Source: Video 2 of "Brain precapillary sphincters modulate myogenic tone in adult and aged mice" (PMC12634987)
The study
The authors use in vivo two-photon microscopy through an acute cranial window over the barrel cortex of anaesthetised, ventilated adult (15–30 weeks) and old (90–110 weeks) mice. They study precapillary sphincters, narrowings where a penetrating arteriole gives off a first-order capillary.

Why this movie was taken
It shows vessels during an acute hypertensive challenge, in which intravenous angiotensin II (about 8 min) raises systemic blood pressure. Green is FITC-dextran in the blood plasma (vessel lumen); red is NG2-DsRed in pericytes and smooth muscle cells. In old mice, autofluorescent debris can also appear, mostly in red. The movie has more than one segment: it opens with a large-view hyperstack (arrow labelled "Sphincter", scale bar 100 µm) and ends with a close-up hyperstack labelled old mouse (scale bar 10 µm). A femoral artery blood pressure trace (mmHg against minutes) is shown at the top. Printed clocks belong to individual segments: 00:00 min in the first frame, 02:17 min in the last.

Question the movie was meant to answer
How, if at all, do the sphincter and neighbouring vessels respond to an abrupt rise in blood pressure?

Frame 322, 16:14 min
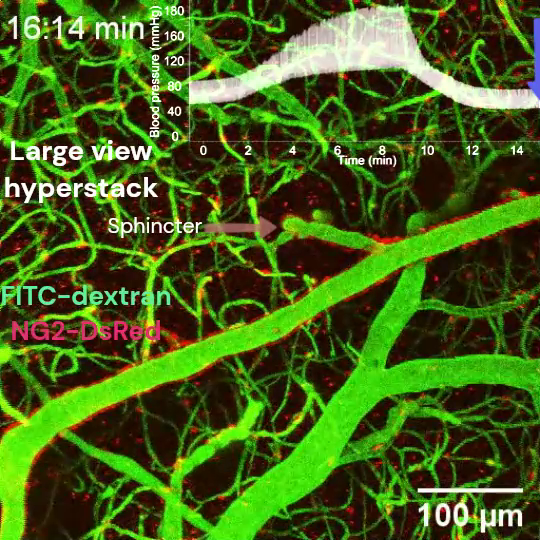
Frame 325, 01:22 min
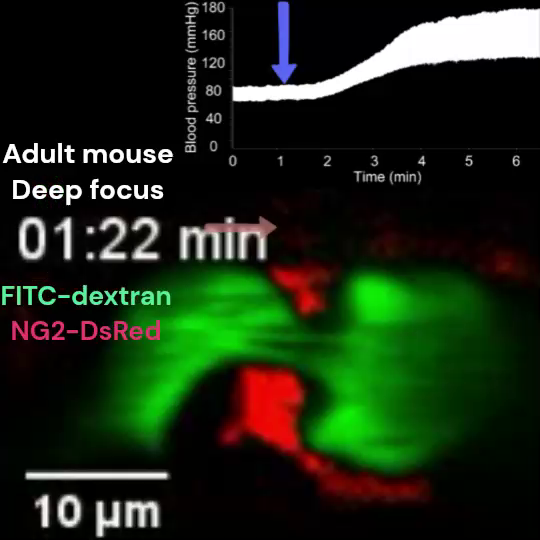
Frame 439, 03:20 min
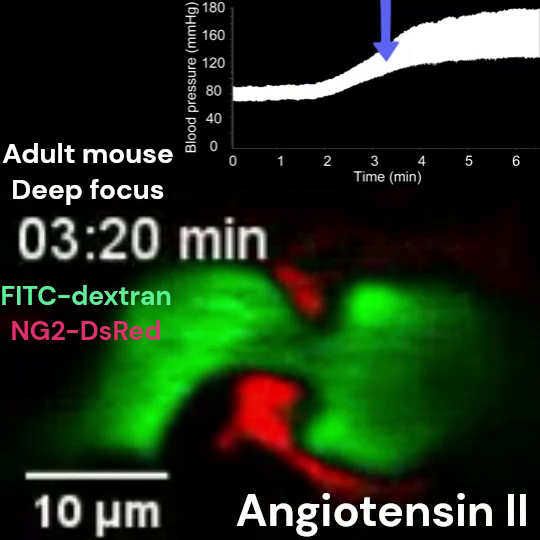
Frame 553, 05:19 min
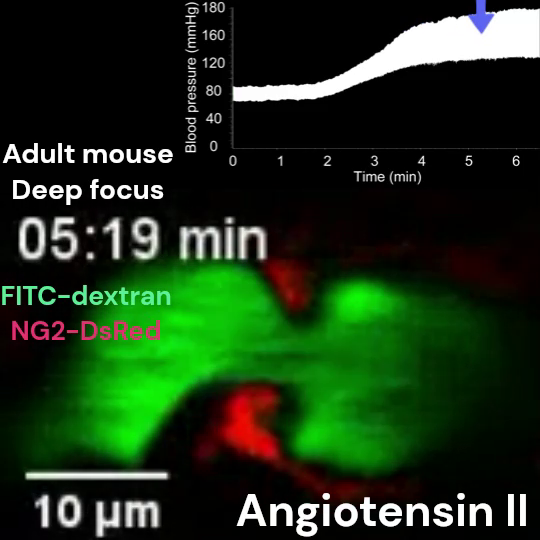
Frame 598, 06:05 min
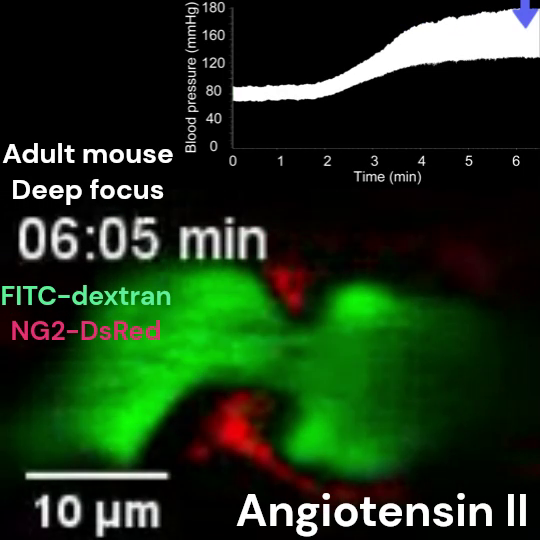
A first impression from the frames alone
Adjacent segments respond in opposite directions: the sphincter neck opens while the arteriole narrows slightly or holds. Seen: under the same pressure rise the neck goes from about 3.1 to 4.5 µm with no constriction first, while the arteriole a few micrometres away narrows by only about 3-5% and then holds. Established: a sphincter is expected to add resistance and shield capillaries, and angiotensin II is itself a constrictor. Inference: the narrowest segment may be the first to yield, or a dilator signal may act locally at the neck. Either would move the resistance drop and expose the capillary when protection is most needed. A focal shift could exaggerate the neck change.

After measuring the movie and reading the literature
Pressure surge opens sphincter while feeding arteriole holds
In one adult mouse vessel filmed as blood pressure rose, the narrow gateway to a capillary ended wider while the arteriole feeding it narrowed about 7% and partly recovered, a difference the paper already plots, though most of the gateway's widening in this clip coincides with a change of focus.

What counts against the finding comes first. In the one adult vessel filmed, about three quarters of the sphincter's widening occurs after roughly 3:40, together with most of a 45% loss of the red pericyte signal from the plane. Neck width and red area are strongly anticorrelated over the segment (r −0.93; −0.43 after differencing). This is a single-plane 'Deep focus' view, so some of that widening may be a new optical section. In the same late phase the arteriole is also re-widening, so the movements are then in the same direction. The missing test, full-depth stacks of this vessel, cannot be run here.

What remains is still a real contrast. Before 3:40 the neck widens about 11% and the arteriole narrows about 6–7%. By the end the neck is 34–40% wider by two brightness-independent measures, and the arteriole, after partial recovery, is still 3% below baseline. The bulb beyond the neck widens too, half of it before most of the red loss, so the neck is not the only segment to yield. An early brief neck constriction is neither shown nor excluded: one measure shows none, a noisier one dips.

The old-mouse clip does not repeat the opposition. Measured away from the printed caption, arteriole width goes from 10.6–10.7 to 9.9 and then 11.1 µm, and capillary area from 61 to 50–51 and then 70 µm²: both constrict, then both open. Its neck is too dim to measure. Neither of the two other movies opened shows an intact sphincter during the pressure rise.

The source paper has the answer with group data. Its depth-projected, drift-corrected diameters show sphincters up about 20–25% within 100 s and about 55% at peak while the mean adult arteriole stays near zero. Fig. 3e tests sphincter against arteriole directly (SP 0.987), and Fig. 3c shows arterioles that constrict and then give way. The authors read this as a myogenic response overpowered by pressure. I favour that at about 65%; the mechanism is untested. A local dilator signal is not excluded, because no other pressor and no passive curve were used.

An earlier model from the same group required the sphincter to contract as inlet pressure rises, so its opening matters for capillary protection. But the opening is already published. The only unprinted detail, how the arteriole's turning point relates in time to the neck's faster opening, rests on one vessel at the moment its focus changes.

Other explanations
1) Change of focal plane/tilt producing most of this clip's neck gain: ~20% as main cause; as a contributor, likely. For: r=−0.93 with red area, and 73% of the gain in the late phase. Against: the arteriole trough and half the bulb gain precede most red loss; the authors' drift-corrected depth projections across mice show the same segment contrast. Red loss could also partly be real displacement of the pericyte as the neck opens; one plane cannot separate these.
2) Active local dilator signal at the neck (endothelial, metabolic or angiotensin-driven): ~12%. For: sphincters show the largest dilation to nerve stimulation. Against: bulb also widens; no evidence of a signal in the movie. Not excluded.
3) Brightness/threshold artefact: <3%. Relative and gradient measures agree on sign.
4) Equal absolute stretch simply looking larger in a narrow tube: not sufficient, since the arteriole ends narrower than baseline.

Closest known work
Nearest: PMC12634987 (source; opened), same challenge, same segment comparison with group data; left as new is only the within-vessel timing, which this clip cannot support.
PMC6971292 (opened at passages and modelling/discussion): sphincter dilates more than the first-order capillary to papaverine, and its model says the sphincter 'has to contract' as inlet pressure rises to keep capillary pressure low. Same structure and group; no in vivo pressure rise in the passages read; here the sphincter opens.
PMC12088055 (opened at passages): in-silico autoregulation model that includes sphincters; no diameters measured in vivo under a surge in the passages read.
PMC9225307 (opened at passages): pressurised arteriole–capillary preparation at 40 mmHg; no surge or sphincter in the passages returned.

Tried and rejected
Tests the claim needs: (1) brightness-independent widths, run, passed for net sign; (2) focus test, run, went against most of the neck's size; (3) full-depth stacks, non-angiotensin pressor, passive curve: cannot be run here. Corrected from my first submission: 'half or more' of neck opening after the arteriole turns is really ~73% at half-maximum; the old-mouse arteriole areas in checks could include the 'Angiotensin II' caption, so I re-measured without those rows. Rejected as unreliable: wall sharpness and left-wall measures; arteriole right edge (moves with the image); large-view pial-artery widths (25.5–29.75 px, no clear trend, not a sphincter measure); old-mouse capillary width (SD ~2 µm in mid-window), area used instead; old-mouse neck, too dim.

